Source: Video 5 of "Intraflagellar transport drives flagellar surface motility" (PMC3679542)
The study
The authors use the green alga Chlamydomonas reinhardtii to ask how intraflagellar transport (IFT), the motor-driven movement of protein trains along the flagellar microtubules, relates to gliding, in which cells move over a solid surface with their flagella adhered to it. They image single IFT trains, track beads on the flagellar membrane and measure forces with an optical trap.

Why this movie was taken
It follows IFT trains in one living cell gliding on a glass surface. The cell carries IFT27-GFP in the pf18 (paralysed flagella) background, so the flagella do not beat. The single greyscale channel is GFP fluorescence, apparently by TIRF microscopy, which lights up only what is close to the glass; bright spots along the flagella are IFT trains. No drug treatment is mentioned. One panel, 33.9 × 23.7 µm, collected at 10 frames/s; scale bar 5 µm. No clock is printed, and about half of the 600 frames in the file may be repeats, so the total real time is unsure.

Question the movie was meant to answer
What do the flagella and the IFT trains in them do as a cell glides, and how does this relate to the direction and speed of the cell's movement?

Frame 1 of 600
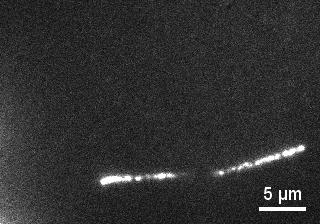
This Chlamydomonas cell rests on glass with its two flagella spread in nearly opposite directions, the posture from which the alga glides. Each flagellum is a membrane-wrapped axoneme along which IFT trains carry cargo. From other work, kinesin-2 drives trains to the tip, where they are remodelled, and cytoplasmic dynein-2 (dynein-1b) returns them to the base. Because pf18 flagella cannot beat, any travel should come from force at the adhered membrane. One candidate mechanism is that a train becomes coupled through the flagellar membrane to the glass; a motor pulling on that anchored train would then move the axoneme, and the cell with it. The linker is unsettled: the coat glycoprotein FMG1-B was long a candidate, but cells lacking both FMG1 isoforms still adhere and glide (PMC12021028). The movie can test whether trains stop relative to the glass as the cell moves, and which flagellum leads.

Here IFT27-GFP marks trains along both flagella, each roughly 9–10 µm long, so both lie close to the surface over most of their length. The dark gap of a few micrometres between them is probably where the cell body and flagellar bases sit above the TIRF field. Signal is heaviest in the outer part of each flagellum, especially at one tip, consistent with trains collecting at the turnaround zone. Some trains are separate spots; others merge. One frame cannot reveal train direction or whether the cell is gliding.

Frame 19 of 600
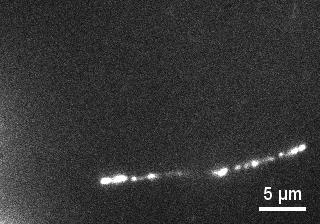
The cell is holding still while IFT keeps running inside its flagella. Both flagellar tips and the bases stay put on the glass, so this interval gives a non-gliding baseline in which train movement relative to the glass equals movement along the axoneme. In one flagellum (the one with the brighter tip), a bright IFT27-GFP cluster that began in the proximal half moves about 4 µm outward and merges with the distal signal, and a second train follows it at similar speed. This tip-directed travel is probably kinesin-2-driven anterograde transport; if no frames are repeated, the speed is roughly 2.5–3 µm/s.

In the opposite flagellum, a bright cluster appears near the base and then barely moves through the last several frames. It could be retrograde trains arriving, a train about to leave, or one paused by coupling to the surface; these frames cannot separate them. Continued transport without displacement suggests that moving trains alone are not enough to propel the cell.

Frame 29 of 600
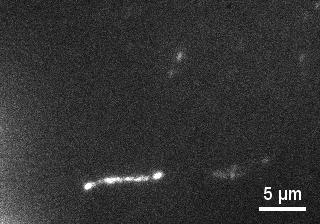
The cell has started to glide, led by the flagellum with the brighter tip. From about frame 22 both tips shift toward that flagellum's distal end, and the leading tip advances about 1.8 µm by frame 29. That is roughly 2.5 µm/s if no frames are repeated. Without beating, a probable cause is dynein-1b on surface-coupled trains in the leading flagellum: a dynein held in place while walking toward the base would push the axoneme tip-first. IFT27-GFP signal behind the leading tip stays nearly fixed on the glass in frames 24–27 as the tip moves away, which fits such an anchor, though merging trains make this tentative. A bright cluster at that flagellum's proximal end moves tipward faster than the tip itself, so anterograde transport probably continues.

The trailing flagellum shifts the same way, then dims abruptly by frame 29 while the leader stays bright. It has most likely lifted out of the TIRF field rather than lost its trains, so the leading flagellum is probably now the main attachment and source of force.

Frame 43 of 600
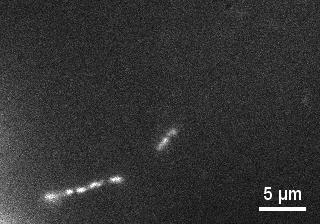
The cell keeps gliding tip-first, powered mainly by its leading flagellum. This flagellum moves as an intact rod, its tip and proximal end both advancing about 4 µm at a fairly steady pace, near 3 µm/s if no frames are repeated. The evidence for anchored trains strengthens: an IFT27-GFP cluster stays at almost the same place on the glass in frames 31–38 while the tip moves past it by about 2 µm. Relative to the axoneme, that cluster shifts toward the base, as expected if dynein-1b walks on a surface-coupled train and pushes the axoneme forward. The proximal cluster moves tipward and merges there, so its identity remains tentative. Tip signal also weakens by frame 34, possibly as trains leave the turnaround zone.

The trailing flagellum nearly vanishes, then reappears as a faint, flickering segment at a steeper angle, about 3 µm long by frame 43. It has probably swung free and is touching down intermittently, offering little opposing pull.

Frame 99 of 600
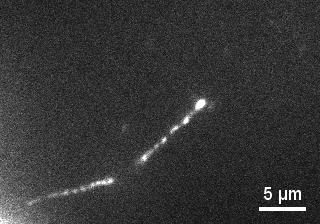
The cell's fast glide ends as the outer part of its leading flagellum loses the glass. In frames 44–58 that distal stretch bends, blurs and flickers while the proximal half stays sharp, and by frame 59 it is sharply visible again, so it probably lifted out of the TIRF field and re-adhered. The leader's tip barely advances until frame 80, then creeps roughly 1 µm by frame 99. Losing surface contact would remove coupled trains from the leader, a probable reason the drive failed. IFT itself never stops: trains keep running tipward from the leader's base, and a few run baseward.

The trailing flagellum fades to about one spot at frame 52, then re-adheres. Its faint, bent distal part at frame 62 is probably just above the glass; by frame 99 it lies straight and bright over about 8 µm. Two bright trains run tipward along it at about 2.2 µm/s, the second passing through the place the first had occupied, so neither is anchored there. Their arrival fits the strong signal that builds at the tip by frame 99, though closer contact may add to it. This flagellum could now pull backward, but the slowdown began while its contact was minimal, so opposing pull alone does not readily explain it.

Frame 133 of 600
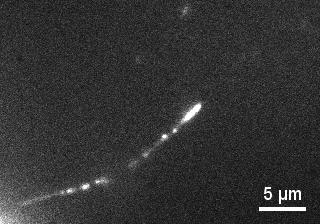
The cell only creeps, about 0.5–0.8 µm toward the original leading flagellum's tip, while IFT runs briskly in both flagella. The re-adhered trailing flagellum gives the clearest baseline: its proximal IFT27-GFP cluster travels about 5 µm tipward by frame 122, and at least two smaller trains follow at similar speed. At roughly 2.2 µm/s this fits kinesin-2 transport and again shows that free-running trains do not propel the cell.

Those arrivals turn the compact tip signal into a bright stretch about 2 µm long, whose rear edge stops advancing by frames 127–133, while the base grows dimmer. Trains are probably queuing for turnaround, although surface-coupled trains could also contribute. The flagellum is not winning a tug-of-war: its tip is drawn slightly back toward the cell, so its renewed contact has not reversed movement but may add drag.

In the leading flagellum, several trains also run tipward from the base at similar speed and at least one runs baseward. None of the tracked trains stays fixed on the glass, although its dim distal part could hide some, which fits the weak propulsion.

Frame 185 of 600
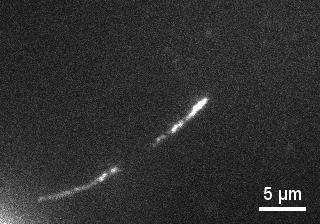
The cell first stays nearly stalled, then reverses, and the formerly trailing flagellum becomes the leader. Through frame 176 both flagella remain in contact and hold their places within about 0.3 µm, while trains run mostly tipward along them. By frame 185 the new leader's tip has advanced 1–1.5 µm, and the other flagellum has been drawn base-first, its free tip moving about 2.4 µm toward the cell. A stall with both flagella adhered, broken by a sudden reversal, fits opposing pulls that have become unequal. Without beating, dynein-1b on surface-coupled trains probably supplies the winning force.

The old leader changes first. A bright train runs tipward along it until about frame 172; from 173 a bright cluster runs baseward from the same place, reaching the base by about 181, while the cell begins to move only after 176. Its speed along the axoneme, about 5 µm/s, exceeds the roughly 3 µm/s usual for retrograde IFT27-GFP (PMC5662288), so more than one train may contribute. This could be coupled trains letting go of the glass, but the movie does not report coupling.

In the new leader, signal about 3 µm behind the tip holds one place on the glass from frame 176 to 185 while other trains pass it, as expected of an anchored train. The old leader also bends and loses its distinct distal spots, probably because its coupling has weakened, and the new leader's proximal part fades, probably as it lifts from the surface.

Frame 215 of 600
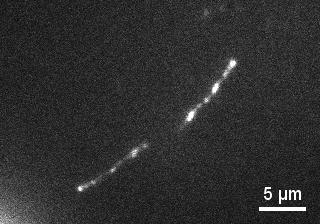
The cell now glides in the reversed direction, with anchoring and normal IFT coexisting in the new leader. Its tip advances about 4.7 µm, averaging 1.6 µm/s. Part of the dense IFT27-GFP stretch that lay behind the tip stays at nearly the same place on the glass until about frame 210 as the tip moves on by some 4 µm, and a weaker signal about 2 µm farther back also stays put for most of that time. The axoneme is sliding past these sites, supporting surface-coupled trains on which dynein-1b pushes it forward. Meanwhile, a cluster leaving the base at frame 190 runs tipward to frame 215, gaining nearly 5 µm along the axoneme. That is roughly 2 µm/s relative to the axoneme, as expected for kinesin-2. It crosses the main anchored site around frame 205 without stopping, and signal remains at that site after it has passed, though trains could have exchanged there.

The trailing flagellum is not simply towed taut. Its tip first moves toward the cell faster than its base, and the shaft buckles between frames 195 and 205. The tip then nearly stops as the shaft straightens, probably because the distal end has re-gripped the glass; any drag has not halted gliding.

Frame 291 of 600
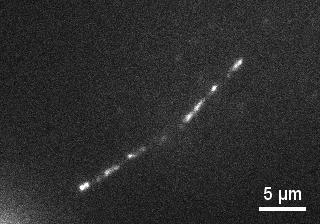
The cell has stopped its reversed glide and settled into a near-stall with both flagella adhered, while IFT continues. Over the interval the brighter flagellum's tip advances only about 0.7–0.9 µm, most of it by frame 228, and the opposite tip is drawn about 0.3–0.5 µm in the same direction. Later changes barely exceed the frame-to-frame jitter.

Trains leave both bases one after another and run tipward, at about 2.1 µm/s in the opposite flagellum, as expected for kinesin-2; baseward tracks are fainter and harder to follow. In the brighter flagellum they start slowly over the first couple of micrometres, perhaps because that stretch slopes up toward the cell body, and then reach full speed. Repeated signal near the base is therefore successive trains entering rather than one anchored train. Signal at the brighter flagellum's tip dims around frame 266 and recovers, and the other tip strengthens by frame 291, as trains arrive and leave.

Both shafts now lie straight, and their tips are slightly farther apart. That fits dynein-1b pulling with nearly equal force in both flagella, as in the earlier stall, but weak coupling in both, or passive adhesion resisting a small force, would look the same.

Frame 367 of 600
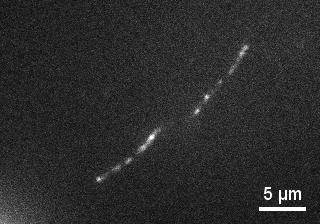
The cell breaks out of its near-stall and starts gliding toward the flagellum that carried the densest basal IFT27-GFP at frame 291. Both tips hold within about 0.3 µm through frame 342 while trains keep running tipward. The trailing tip starts to shift at about frame 350, and by frame 367 the leading tip has advanced about 1.6 µm from its stalled position, most of that in the last 13 frames. The opposite tip is drawn about 2 µm toward the cell, so both flagella again move as one connected system.

As in the earlier reversal, a balance of dynein-1b pulls probably tipped, through added coupling in the leader or release in the trailer. A faint leader spot, roughly 4 µm behind the tip, stays at one place on the glass from about frame 354 to 367 as the tip moves on and other trains run past. That persistence favours a surface-anchored train, although a faint spot could still exchange material with passing ones.

The trailing flagellum bends, and its blurred basal stretch becomes sharp and bright. That could be its base settling closer to the glass, or trains entering or returning there, so the brightness alone does not identify a force-producing anchor.

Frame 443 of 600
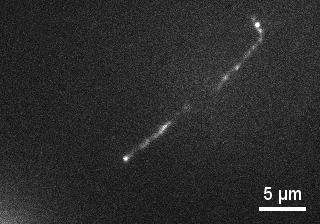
The cell continues to glide toward the same leading flagellum but slows, and the leader's distal part buckles. The trailing tip is drawn about 2 µm toward the cell by frame 392, near 0.7 µm/s, then only about 1.6 µm over the next 51 frames, near 0.3 µm/s. The trailing shaft, bent at frame 367, is straight by frame 380, consistent with being towed under tension.

The leader bends about 2 µm behind its tip from frame 392. Its tip then barely advances through frame 418 while the rest of the cell creeps forward, and around frames 412–416 the stretch behind it vanishes, probably by arching out of the TIRF field. That stretch is back by frame 424 with the tip swung sideways and the bend sharper. A tip gripping the glass while dynein-1b on coupled trains farther back pushes the axoneme forward would explain this compression, and its resistance may contribute to the slowdown. Tip-generated steering is an alternative.

Trains keep running tipward in both flagella, at roughly 2 µm/s along the moving leader. The leader's faint glass-fixed spot persists to about frame 379, a probable anchor during the faster part of this glide; none is as clear mid-shaft once the cell slows.

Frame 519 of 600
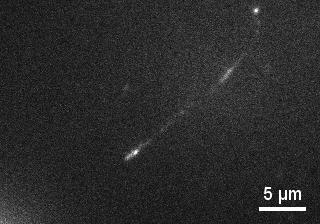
The cell has stopped gliding, while IFT continues and the leader's distal end lets go of the glass and re-adheres. The trailing tip stays within about 0.2 µm of its place throughout. Along that flagellum a series of trains runs from base to tip at about 2.5 µm/s, so kinesin-2 transport is again running without propelling the cell. Its brightest tip signal ends about 1 µm basal to the unmoved tip, as newly arrived trains collect there.

The leader's bent distal stretch fades by frame 481, nearly vanishes by 494, and returns by 506, probably after lifting out of the TIRF field. As it fades, from about frame 475, a bright cluster that had been moving tipward gives way to one running baseward from mid-shaft at about 4 µm/s, reaching the base by 488. That is probably dynein-1b transport, and with the cell still it does not move the axoneme; whether a train turned back before the tip or two trains crossed is unclear.

By frame 519 the leader's tip lies roughly 0.8 µm farther out and the bend is gentler. Because the opposite tip did not follow, this is probably the elastic axoneme unbending after its grip was released, not renewed gliding. Release without acceleration weakens the idea that tip resistance alone slowed the cell; balanced dynein-1b pulls or weak coupling remain possible.

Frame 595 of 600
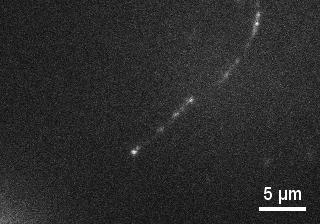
The cell stays stalled for most of this interval, then makes a brief glide toward the same leader. Both ends hold within about 0.3 µm through frame 586. Between about frames 587 and 595 the trailing flagellum's tip is drawn about 0.8 µm toward the cell, near 1 µm/s. The whole shaft has shifted: no signal is left where the tip used to lie, and the flagellum stays straight rather than buckling, so a train merely leaving the tip does not explain it. The leader's tip is at the edge of the view, so its advance cannot be measured.

IFT runs throughout. In the trailing flagellum, two trains can be followed tipward from about frame 555 to 575 at roughly 2.3 µm/s, consistent with kinesin-2. During the glide a fainter spot runs baseward along the same flagellum, probably driven by dynein-1b. The trailing flagellum's proximal stretch also sharpens into distinct spots as movement starts, as at frame 367, perhaps from closer contact or arriving trains. The leader's distal stretch is visible again as a smooth curve dotted with trains, so it has probably re-adhered, perhaps giving dynein-1b more surface-coupled trains to pull on. Neither change proves which trains supply the force.

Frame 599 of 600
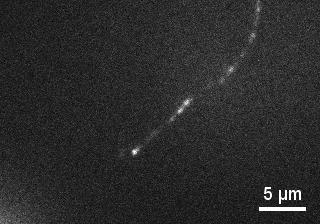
The brief glide is over and the cell is still again, while IFT continues inside both adhered flagella. The bright IFT27-GFP spot at the end of the lower, trailing flagellum stays within about 0.1–0.2 µm from frame 595 to 599. It marks that flagellum's displaced tip: the faint signal about 1.3 µm beyond it in the last frame appears only briefly, and no shaft signal joins it, so it is probably not part of the flagellum.

In the same flagellum, a cluster moves 1–2 µm toward the base and merges with signal already there. With the cell nearly still, this is probably retrograde transport by dynein-1b. Dynein-driven movement without gliding fits a need for coupling between trains and glass: an uncoupled train carries its cargo home without pushing the axoneme. Spots in the other flagellum rearrange too ambiguously over these few frames to follow.

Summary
A *Chlamydomonas* cell glides on its two adhered flagella while IFT trains run inside them. The flagella are paralysed, so beating cannot drive the movement. The best-supported mechanism is that dynein-1b on trains coupled to the glass pushes the axoneme tip-first; uncoupled trains carry cargo without moving the cell.

The cell held still until about frame 22, then glided at 2.5–3 µm/s until frame 43 while the trailing flagellum lost contact. It stopped as the leader's own distal part lifted from the glass (frames 44–58), then crept or stalled until frame 176. It then reversed and glided at about 1.6 µm/s with the former trailer leading, slowing by frame 218. After another near-stall it moved off in the same direction from about frame 350, slowed through frame 443 as the leader's distal part buckled, and stalled, except for a brief glide of about 0.8 µm at frames 587–596. IFT continued throughout. No repeated frames were found, and tipward trains move at 2–2.7 µm/s, close to the 2.1 µm/s reported for IFT27-GFP (PMC5662288), so at 10 frames/s the movie lasts about 60 s.

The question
Largely answered for direction, only partly for speed. The cell glided with one flagellum leading tip-first and the other drawn behind (frames 22–43, 176–218, 350–443), and reversal exchanged their roles. In each glide some IFT27-GFP signal in the leader stayed fixed on the glass as the axoneme advanced (frames 27–39, 176–210, and a faint spot 354–379), so it moved baseward along the axoneme, as expected of anchored, dynein-driven trains. Other trains ran tipward at ordinary speed whether the cell glided or stood still, and some ran baseward with the cell still (frames 475–488), so transport alone does not set direction or speed. Anchored trains could not be counted or matched to speed because clusters merged. Dynein and coupling to the glass were not tested directly here.

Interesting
1. Loss of coupling in one flagellum may decide what the cell does. The first glide ended as the leader's distal part lifted off, with the trailing flagellum barely touching, so no tug-of-war was needed. Before the reversal a bright cluster ran baseward through the old leader from frame 173, about 0.3 s before the cell moved. The order is clear; cause is not, from one example of each. Test with many full-rate kymographs, a surface-contact image and a trap measuring force.

2. The leader buckled about 2 µm behind its tip (frames 392–443), then its tip moved outward without the opposite tip following (by frame 519). The tip may adhere separately, acting as a brake or steering point. The bending is clear; its cause is uncertain. Test by imaging adhesion by interference reflection and freeing the tip with a trap. Cells lacking both FMG1 coat proteins still glide and adhere more strongly (PMC12021028), so they could show whether tip grip depends on the coat.

3. A tipward train crossed an anchored site near frame 205 without stopping while the cell glided. Anchoring may leave anterograde tracks open; other work places anterograde trains on the B-tubule and retrograde trains on the A-tubule of each doublet (PMC11770126). Moderate confidence in the crossing; which tubules are used is not visible. Test with two-colour motor and train imaging or photobleaching gates, then correlative electron tomography.

